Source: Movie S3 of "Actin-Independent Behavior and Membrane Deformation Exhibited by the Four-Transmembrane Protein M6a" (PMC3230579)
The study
The authors over-express M6a in cultured cell lines, where it induces thin membrane protrusions that they call membrane tubules. They examine what these are made of, how they move, and how they respond to drugs and to an antibody against M6a.

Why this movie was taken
It is one of several live recordings of tubular fragments lying separate from the cell bodies, each with a different reagent added. Here the reagent is latrunculin B (1 µM), which disrupts actin filaments. The fragments are enriched with M6a fused to a red fluorescent protein (RFP-M6a), shown as white on grey in a single panel; brightness reports M6a. There is no actin marker. The drug is present while "LatB" is printed in the upper left corner; the first frame has no such label and the last one does. Images were taken every 10 s; no clock is printed, and the file repeats many frames. The cell line is not stated for this movie. No scale is given; a small white mark at lower left is unexplained.

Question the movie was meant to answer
Does latrunculin B change the shape or movement of the M6a-containing tubular fragments, and if so, how?

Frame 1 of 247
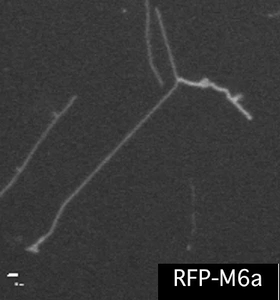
These are membrane tubules that have come apart from the cells that made them, so whatever shape or movement they show must come from their own membrane, any cytoskeleton left inside and their grip on the substrate. M6a, a four-transmembrane relative of the myelin proteolipid protein, sits in that membrane. In other work, over-expressing it makes neurons and COS7 cells form many filopodia, which are normally filled with actin filaments [PMC6131581]. Latrunculin B binds actin monomers and so starves filaments that depend on turnover. If actin supports or moves these tubules, the drug should make them stall, bead or collapse; if membrane and M6a suffice, they should carry on.

Before the drug, the fragments are extended and mostly continuous. One long tubule runs straight from a three-way junction, then turns at two shallow corners before a small flared foot, so it is probably pinned to the substrate at those corners as well as at its ends. From the same junction, a brighter, kinked arm carries a knob and a side spur, so it holds more M6a per length, probably because membrane is folded or several tubules lie together. A thinner tubule completes the junction, with a separate loose tubule beside it. A neighbouring tubule bears short spurs that could be budding branches or attachment points. A fainter, interrupted one holds little M6a. A single frame cannot show whether any of them are moving, and actin is unlabelled.

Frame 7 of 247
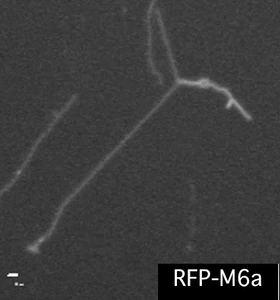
Before any drug, the fragments already move without a cell body: they bend and swing while their ends and junction stay almost in place. The spur on the M6a-rich arm switches from one side of its parent tubule to the other, within a single 10 s imaging step, and the kink at its base relaxes. It is therefore a freely pivoting side branch and not an attachment point. The loose tubule beside the junction changes from a smooth curve to a wavy one with a hooked end, and the neighbouring tubule bends slightly too.

The long tubule does not move: its straight run, its two corners and its flared foot stay where they were, as expected if it is held at several points, so slack and grip probably decide which parts move. Thermal bending of soft membrane or medium flow could explain the motion, but residual actin activity is not excluded. This motion is the baseline for latrunculin. The M6a signal looks softer and dimmer at the end, probably from focus drift rather than protein loss.

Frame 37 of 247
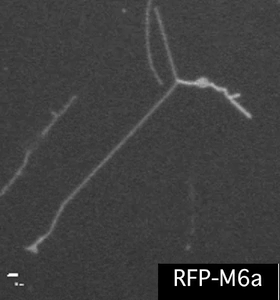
The fragments keep fluctuating before latrunculin, and the spur on the M6a-rich arm now shows that this motion is three-dimensional and reversible. It stayed on one side for about a minute, shrank for two images to a bright spot as if pointing along the line of sight, then reappeared on its original side at a similar length. It has therefore probably swung through the vertical on a flexible base; retraction and regrowth are less likely. The long pause suits a thermally jostled or flow-driven branch, though residual motor activity remains possible.

The neighbouring tubule's slack middle snaps from one side to the other, often between successive 10 s images, while its tip and lower part hold. The bends alternate direction and do not travel along the tubule, so this is jostling of a stretch pinned at both ends. By the end it straightens with a faint gap midway. Its two halves have not recoiled, so the stretch has probably lifted out of focus, although a break is possible. The loose tubule loses its hook and becomes a smooth curve again, while the long tubule, junction and flared foot hold still, supporting firm anchorage. M6a signal sharpens again, consistent with the earlier dimming being focus.

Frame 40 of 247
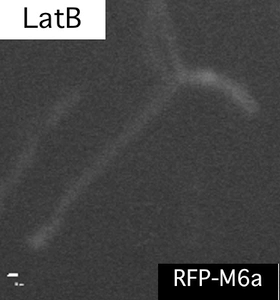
Latrunculin B is now in the medium, and the tubules have so far survived its addition. The long tubule still reaches from junction to foot, the M6a-rich arm keeps its bend and its brighter knob, and the loose and neighbouring tubules remain. The anchors therefore held through the disturbance of adding drug. The widening and dimming affect every tubule at once, so they reflect lost focus, not swelling or M6a loss; the whole network also shifts together by about a thirtieth of the long tubule's length, as a nudged dish would.

Gross detachment or collapse can be ruled out at this moment, but beading, spur movement and the fate of the neighbouring tubule's gap cannot be judged. The faint tubule is barely detectable, probably because its little M6a is spread too thin. The label, the shift and the defocus all arrive within one imaging step, so the moment of addition itself is not recorded. Actin loss usually takes minutes in cells, and the delay since addition is unknown, so this early survival does not yet show that the tubules can do without actin.

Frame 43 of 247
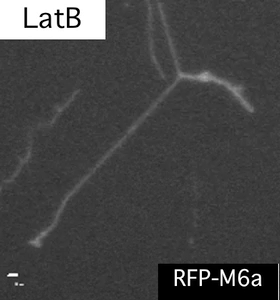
With focus back, the tubules prove intact in latrunculin B: none has collapsed, retracted or broken into a row of beads. The long tubule still joins junction to flared foot, and its two corners near the foot keep the angles they had before the drug, so its contacts held through the addition. The M6a-rich arm keeps its knob and curve. The faint tubule is again a dim, interrupted trace, so its near-disappearance was optical.

The neighbouring tubule is now strongly wavy, with a sideways step midway where faint M6a signal appears to bridge the earlier gap. This favours a slack stretch that had left focus over a break, and it is the same kind of sideways bend this stretch made before the drug. The spur is a short, blurred stub on the arm's outer side, probably tilted out of focus.

Shape therefore survives early exposure, but only one 10 s step has passed since the label appeared, so continued movement is still untested.

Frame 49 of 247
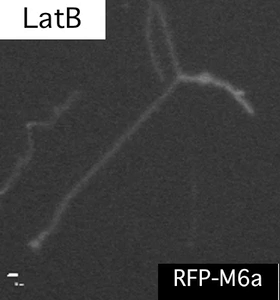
The tubules keep bending in latrunculin B, so this early exposure has not stopped their motion. The slack neighbouring tubule first smooths out, with its middle fading again, then folds into a sharp corner joined by a distinct cross-piece, apparently within one imaging step. M6a-bearing membrane can now be followed across the earlier gap, which makes a break unlikely. The corner stays crisp while most other tubules blur, so this slack stretch probably rides at a different height from the anchored ones.

The loose tubule's upper part also swings over to meet or cross the tubule running up from the junction. The spur remains on the outer side of its arm, changing little, and has not flipped yet. The junction and foot hold, and the long tubule keeps its bend.

Motion this soon fits passive jostling of flexible membrane better than a need for rapid actin turnover, but stable actin could persist over these few images, and flow from adding the drug could contribute.

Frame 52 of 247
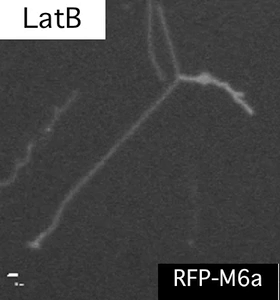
The slack neighbouring tubule undoes its fold in latrunculin B, so the sharp corner was a passing bend and not a drug-induced collapse. Within about one imaging step, the corner and cross-piece give way to a slanting, finely wavy course with one bright spot midway and, below it, a stretch too faint to follow, while its lower part curves to a new position. The upper end hardly moves, so it is probably tethered. The spot could be membrane seen end-on, a small local swelling or a free end; one spot is not beading. The faint stretch could be membrane out of focus, as before, or the start of a break.

The loose tubule also swings back, separating from its neighbour at the top and bending more sharply lower down. The earlier meeting was therefore a transient crossing or near approach, not fusion.

As focus improves, the junction, foot and M6a-rich arm prove steady. The spur keeps its side, and the long tubule keeps its corners, as expected of substrate contacts. Fast, reversible bending of the slack parts fits passive fluctuation of flexible membrane, though drug-resistant actin remains possible.

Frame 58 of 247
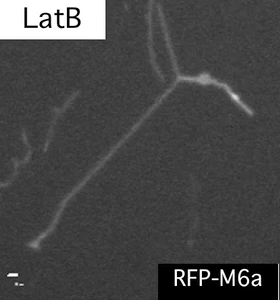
The M6a-rich arm's side spur now moves in latrunculin B, the test still missing from earlier notes. Its sideways stub shortens, then becomes a compact bright spot on the arm. This resembles its pre-drug flip, so the spur has probably swung toward the line of sight, stacking its M6a signal; lying along the arm or retracting is also possible, and it has not emerged on the other side.

The slack neighbouring tubule now behaves as two pieces. Its upper part first curls toward a bright tip, then extends downward as a smooth strand, while the lower part swings away to end in an upward-pointing tip. Both ends are fairly sharp and move independently. Until the sharp corner it could be followed as one line and flexed as one, so it has most likely parted in the last few images, after that corner formed, and two overlapping tubules are an unlikely alternative. Neither piece recoils or beads, and untreated M6a tubules in a companion movie also break into pieces, so latrunculin need not be the cause.

The junction, long tubule and foot hold still. Flexible free ends therefore keep moving in the drug, as passive membrane fluctuation would allow.

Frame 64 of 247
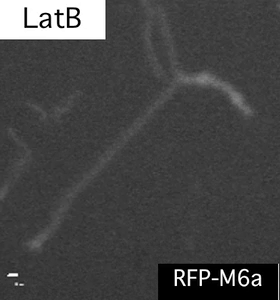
The spur and the broken tubule's free ends keep swinging in latrunculin B, which fits flexible membrane being jostled better than growth driven by actin assembly. The spur's compact bright spot reopens into a short stub on the same outer side of the M6a-rich arm, apparently within one imaging step. It therefore probably tilted toward the line of sight and came back, without completing a flip; rapid retraction and regrowth is less likely, though not excluded.

The upper piece of the neighbouring tubule first curls its lower end into a hook, then lifts that end to make an open V, while its other end stays put like a tether. The lower piece trades its waves for a single bend. The two move independently and have not rejoined, supporting separate pieces.

The junction, long tubule and foot hold position. Their final broadening is shared defocus, so it is not swelling, and the spur cannot be followed there.

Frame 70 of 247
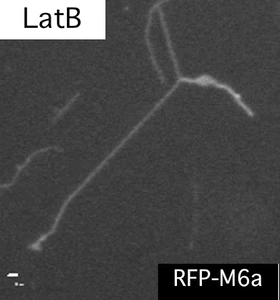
The tubules' free ends still swing freely in latrunculin B, and the anchored framework stays intact. The lower piece of the neighbouring tubule first straightens until its tip lies close to the upper piece. Then, within about one imaging step, it folds over toward the long tubule. The two pieces came near without rejoining, which supports separate fragments. The upper piece keeps one straight, tethered stretch, while the other limb of its V disappears within one imaging step. It is still missing when the tethered stretch is sharp, so it has either lifted well out of focus or been shed. The spur lies close along the M6a-rich arm, then becomes a compact bright spot again, probably another tilt toward the line of sight.

With focus restored, the long tubule shows the same two corners near its foot as before the drug, at the same angles. Substrate contacts probably pin it there, and those contacts have not slipped. M6a still runs continuously through it, without serial beading. Large, rapid reorientations with no net growth remain best explained by passive jostling, but stable actin cannot be excluded.

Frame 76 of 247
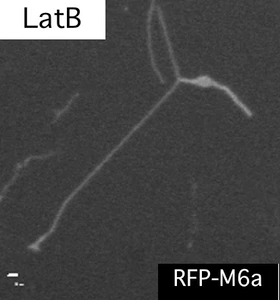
The M6a-rich arm loses its spur as a separate feature in latrunculin B, within about one imaging step. The compact bright spot vanishes and leaves a smooth, straight outer arm with the same tip, and the arm stays smooth afterwards. The spur has most likely swung down to lie along its parent, where their M6a signals overlap; merging into the arm or detaching would look similar, and its return would settle it.

Other free stretches keep bending too. The lower piece of the broken neighbour unbends its far part into a nearly straight run, while its free end stays extended toward the long tubule. The upper piece shows a small fork at its lower end, perhaps the limb that had left focus. The loose tubule then swings upright at its top, opening the arch it made with the junction tubule.

The junction, foot and the long tubule's corners hold, so these contacts persist in the drug. The faint tubule looks dotted, but it was interrupted before latrunculin, so this is not evidence of drug-induced beading.

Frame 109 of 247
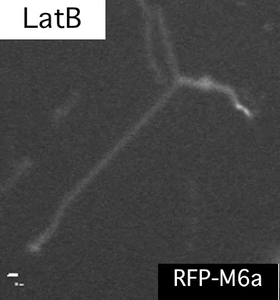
The M6a-rich arm's outer part now flexes in latrunculin B after staying smooth and straight through the first part of this interval. From about three minutes after the label, a slight kink grows into a sharp step, its end turns outward, and then the step partly relaxes. The tip stays nearly in place, so the segment between probably gained slack, perhaps by losing a contact or by tipping in height. It stays sharp while the junction and long tubule blur, which supports its lying at another height. Before the drug this segment hardly moved except for its spur. Loss of internal actin could make it more flexible, but one bending arm does not show this. The spur has not clearly returned.

The broken neighbour's lower piece folds its free end back into a curl with a bright spot. A separate strand then appears beside it for one image, and afterwards only a short stub remains, even when focus improves. Its free end has probably been shed, though lifting out of focus is possible. Small M6a-bearing scraps and a diffuse patch also drift across the field and move on, so loose membrane is travelling in the medium. The neighbour's upper piece, junction, foot and long tubule hold, without retraction or clear beading, so anchorage persists in the drug.

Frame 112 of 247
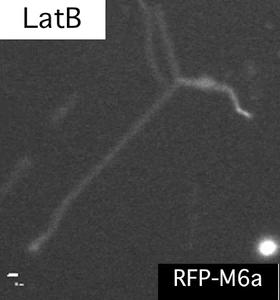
A compact, strongly RFP-positive body drifts in beside the tubules within about one imaging step, most likely a floating vesicle or scrap of M6a-rich cell membrane carried by the medium. A diffuse glow at the same edge beforehand suggests it was already nearby, outside the field or out of focus. It touches no tubule, and its M6a signal is at least one and a half times that of the whole neighbouring tubule before it broke. The membrane that tubule has lost could therefore not have made it, and the long tubule has not shortened, so it is not a product of tubule collapse in latrunculin B. Like the scraps before it, it shows that loose material is moving through the medium, consistent with flow also jostling the tubules.

In the same step, the M6a-rich arm steepens its step again and sharpens the corner before its tip, while the tip itself hardly moves. The partial relaxation I described was therefore temporary, and this segment is still fluctuating between two steadier points. The long tubule, junction and foot hold and no beads form. The spur still has not clearly returned.

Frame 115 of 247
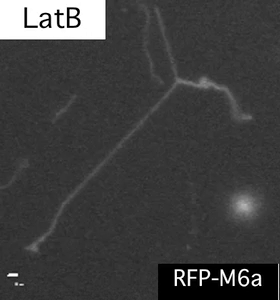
The M6a-rich body keeps drifting in latrunculin B, covering about a fifth of the long tubule's length in 10 s and passing the M6a-rich arm without touching any tubule, so it is free material moving with the medium or by diffusion. It turns broad and dim just as the anchored tubules sharpen, yet its summed M6a signal stays of the same order. That points to a different height, probably above the substrate, rather than bursting or losing M6a.

The outer part of the M6a-rich arm softens along with the body, supporting the earlier idea that this segment is lifted off the plane of the junction and foot. Its end now turns outward almost at a right angle while the tip hardly moves, so it is still flexing between steadier points. The broken neighbour's lower piece has also changed from straight to curved.

Refocused, the long tubule is thin and continuous, with its corners and flared foot intact. Its earlier broadening was therefore optical, and about four minutes of latrunculin have not beaded or detached it. The loose tubule is wavy with a hooked end, a shape it also took before the drug.

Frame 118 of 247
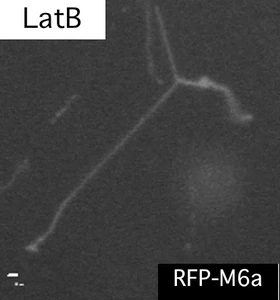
The free M6a-rich body is carried further along, toward the long tubule, and probably also further from the tubules' height. Within about one imaging step it spreads into a dim, broad glow, while the junction, foot and long tubule soften only slightly, so mostly its own height has changed. A burst would also scatter its M6a, but the even, rounded glow fits defocus better. The glow now reaches the faint tubule, whose lower spot stays put, so nothing shows contact or pulling.

In the same step, the outer segment of the M6a-rich arm becomes wider and more diffuse between two ends that barely move. It has probably tilted or lifted, or moved during the exposure, rather than swollen. The loose tubule smooths its waves and keeps a small hook, and the broken neighbour's pieces shift slightly. Slack membrane thus still fluctuates in latrunculin B while the anchored framework holds without beading or retracting.

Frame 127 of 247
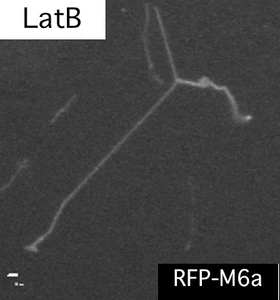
The free M6a-rich body crosses over the long tubule near the junction and leaves without visibly disturbing anything. Its glow spreads and thins at each 10 s step, first over the junction and then beyond the loose tubule, until it is no longer distinct. It keeps the same general heading throughout, so the medium is flowing and diffusion alone is unlikely. Its summed signal is roughly kept as the glow widens over the long tubule, as expected if it rises further from their height and not if it bursts. The faint tubule reappears where the glow had lain, with its lower spot in place, so the body neither captured nor displaced it.

With focus restored, the outer segment of the M6a-rich arm is again a narrow strand, so its earlier width was defocus or motion and not swelling. It still bends sharply before a steady, bright tip. The arm's knob now looks like a tiny loop or fold, which supports stacked membrane as the source of its extra M6a; the spur has not clearly returned.

The loose tubule leans toward the junction tubule, then bows away. Slack membrane thus keeps fluctuating in latrunculin B, now with visible flow as one possible driver, while the long tubule stays continuous from junction to foot.

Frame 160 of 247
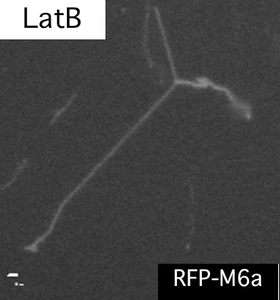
The outer part of the M6a-rich arm swings out of its stepped shape in latrunculin B, while the rest of the network holds. It blurs, briefly sharpens into a crisp step with its end turned outward, then blurs again and settles into a nearly direct slant toward a tip that has barely moved. The crisp return midway shows the membrane was still a continuous, narrow strand, so the earlier blur was not swelling.

At the end, the junction and inner arm are sharp again but the outer segment stays fanned out with a brighter margin. Shared defocus cannot explain that; the segment has probably lifted, folded into a loop or moved during the exposure, though local widening is possible. The spur has not clearly returned.

The loose tubule's lower part straightens, zigzags, fades, then reappears for an image with a sharp sideways step and its end curled beside the junction tubule, before fading again. The fading was therefore loss of focus and not loss of membrane, and this part now bends more than it did before the drug. Both pieces of the broken neighbour stay nearly in place, and the long tubule keeps its corners and foot. Slack membrane therefore still fluctuates more than six minutes into latrunculin, without retraction or serial beading.

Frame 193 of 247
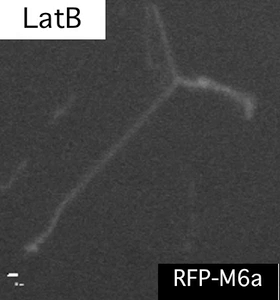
The outer part of the M6a-rich arm now switches back and forth between two shapes in latrunculin B, so this is reversible bending and not a progressive collapse. It goes from the fanned slant to a hook of about a right angle and back, then into the hook and back, and ends in the hook again: three visits in under two minutes, some with an intermediate curve between, while its tip barely moves. The sharpest hook is a narrow, continuous strand, so the fan was not lasting local widening; slack membrane lifting or swinging during the exposure explains it better. Slack held between two steadier points could flip this way by passive jostling, though residual actin is not excluded.

The loose tubule's lower part returns as a zigzag with a foot turned toward the junction, supporting my view that it had left focus. The knob again looks folded, but the spur has not clearly returned. The long tubule was thin, continuous and still anchored when last sharp; the final broadening affects every tubule, so it is defocus, not swelling.

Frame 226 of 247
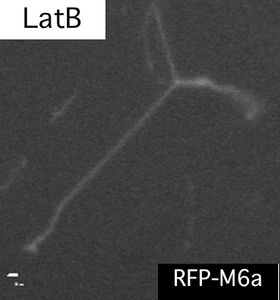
The tip region of the M6a-rich arm loosens further in latrunculin B, while its inner half and the anchored network stay put. The hook persists for most of the interval, blurs, then sharpens briefly with its corner pushed further outward than before, so this stretch now has more slack or has lost a contact. It then spreads into a diffuse, rounded bulge, returns for one image to the slant with a bright tip, and bulges again at the end, although the tip itself barely shifts. The inner arm and long tubule stay narrower than this end, so shared defocus cannot explain it. Slack membrane has most likely lifted or is moving fast enough to smear during each exposure. Because the bulge comes and goes within single imaging steps, swelling is an unlikely cause.

The loose tubule bows away from the junction tubule, closing an arch at its top, and the turned foot I described fades. Both pieces of the broken neighbour hold position. The long tubule keeps its corners and foot, without beading or shortening, so ten minutes after the label anchorage and overall form persist in latrunculin, as a framework not dependent on actin turnover would.

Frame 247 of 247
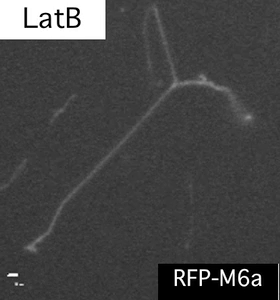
The tubules end the recording still extended and flexing in latrunculin B. The rounded end of the M6a-rich arm narrows to a slant with a bright tip, bulges once more, then returns to the slant, so lasting swelling is now unlikely. The stretch before the tip stays diffuse even when the inner arm is crisp, so this slack membrane probably still lifts or moves during each exposure. The inner arm changes too: between junction and knob it had been straight or slightly sagging, and it now bows to the other side and stays so to the end. Its knob resolves there into a small hooked projection, again suggesting folded membrane; a lost contact or released slack near the knob is a possible cause. The spur has not clearly returned.

The long tubule remains thin and continuous between junction and foot, keeping its corners, and the loose tubule keeps its arch. Across the recording, latrunculin caused no evident collapse, retraction, serial beading or loss of movement; the arm flexes more late than early. Shape and bending therefore probably do not require ongoing actin assembly; membrane, its contacts and passive jostling could suffice. Without an actin marker in these fragments, stable actin remains possible, and the neighbour's break and the missing spur remain unexplained.

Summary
Membrane tubules carrying RFP-M6a, separate from any cell, kept their overall form and bent repeatedly before and during latrunculin B. Each image is shown three times, so about 2 minutes precede the drug label (frame 40) and about 11.5 minutes follow it. Before the drug, the neighbouring tubule's slack middle snapped from side to side and a spur on the M6a-rich arm flipped sides, while junction, tip and flared foot stayed nearly fixed. In the drug, the neighbour folded and unfolded (49–52), behaved as two pieces (58), then lost its free ends (by 71 and 98). The spur disappeared by 74. The arm's outer part began kinking at about 95, and a free M6a-rich body was carried past by the medium (112–124). The arm then switched between hook and slant to the end, and its inner part bowed over from 230.

The long tubule keeps the same two corners near its foot, at the same angles, from first frame to last. Fixed points and slack therefore probably set which membrane moves; flow and thermal jostling could drive it.

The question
Largely answered for general form and movement. Latrunculin B caused no general collapse, retraction, serial beading or arrest: the long tubule's path and sharp-focus width were unchanged, and its summed M6a signal fell only about 15%, as bleaching could explain. For comparison, an antibody to M6a in a companion movie collapses similar tubules into bright knots and stills them within about five images. The same latrunculin dose leaves a cell edge without filopodia at 10 minutes in another, so the drug works in cells over this time.

Movement did not fall. Step-to-step bending of the arm's outer part rose roughly tenfold from before the drug to the last third, and the loose tubule's lower part also bent more. This may be lost contacts, flow or loss of internal actin; the untreated movie is too short, about 4 minutes, to tell. The neighbour's break and shedding need not be drug effects, because untreated tubules there also break up. Actin is unlabelled, so stable filaments in these fragments could persist.

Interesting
1. The neighbour's surviving pieces lie on their original line and end at its two original spurs. From frame 104 on, no image shows membrane between them, and the pieces barely move. Spurs may mark substrate contacts, with the free membrane between them shed. Moderate confidence in the loss, low to moderate in its cause; test with interference reflection microscopy and z-stacks.

2. The arm's outer part flips between hook and slant while its tip barely moves (160–247), after being nearly rigid before the drug. Slack membrane held at two points may have two favoured shapes. Moderate confidence for reversible bending, low for its cause; test with a vehicle control of equal length, faster imaging, ATP depletion and controlled flow.

3. The arm holds much more M6a signal than tubules joined to it, and its knob resolves into a small hook (1, 247). Folded or bundled membrane could explain this, as could local M6a enrichment. Moderate confidence in the difference, low in its cause; compare M6a with a lipid dye and use correlative electron microscopy.

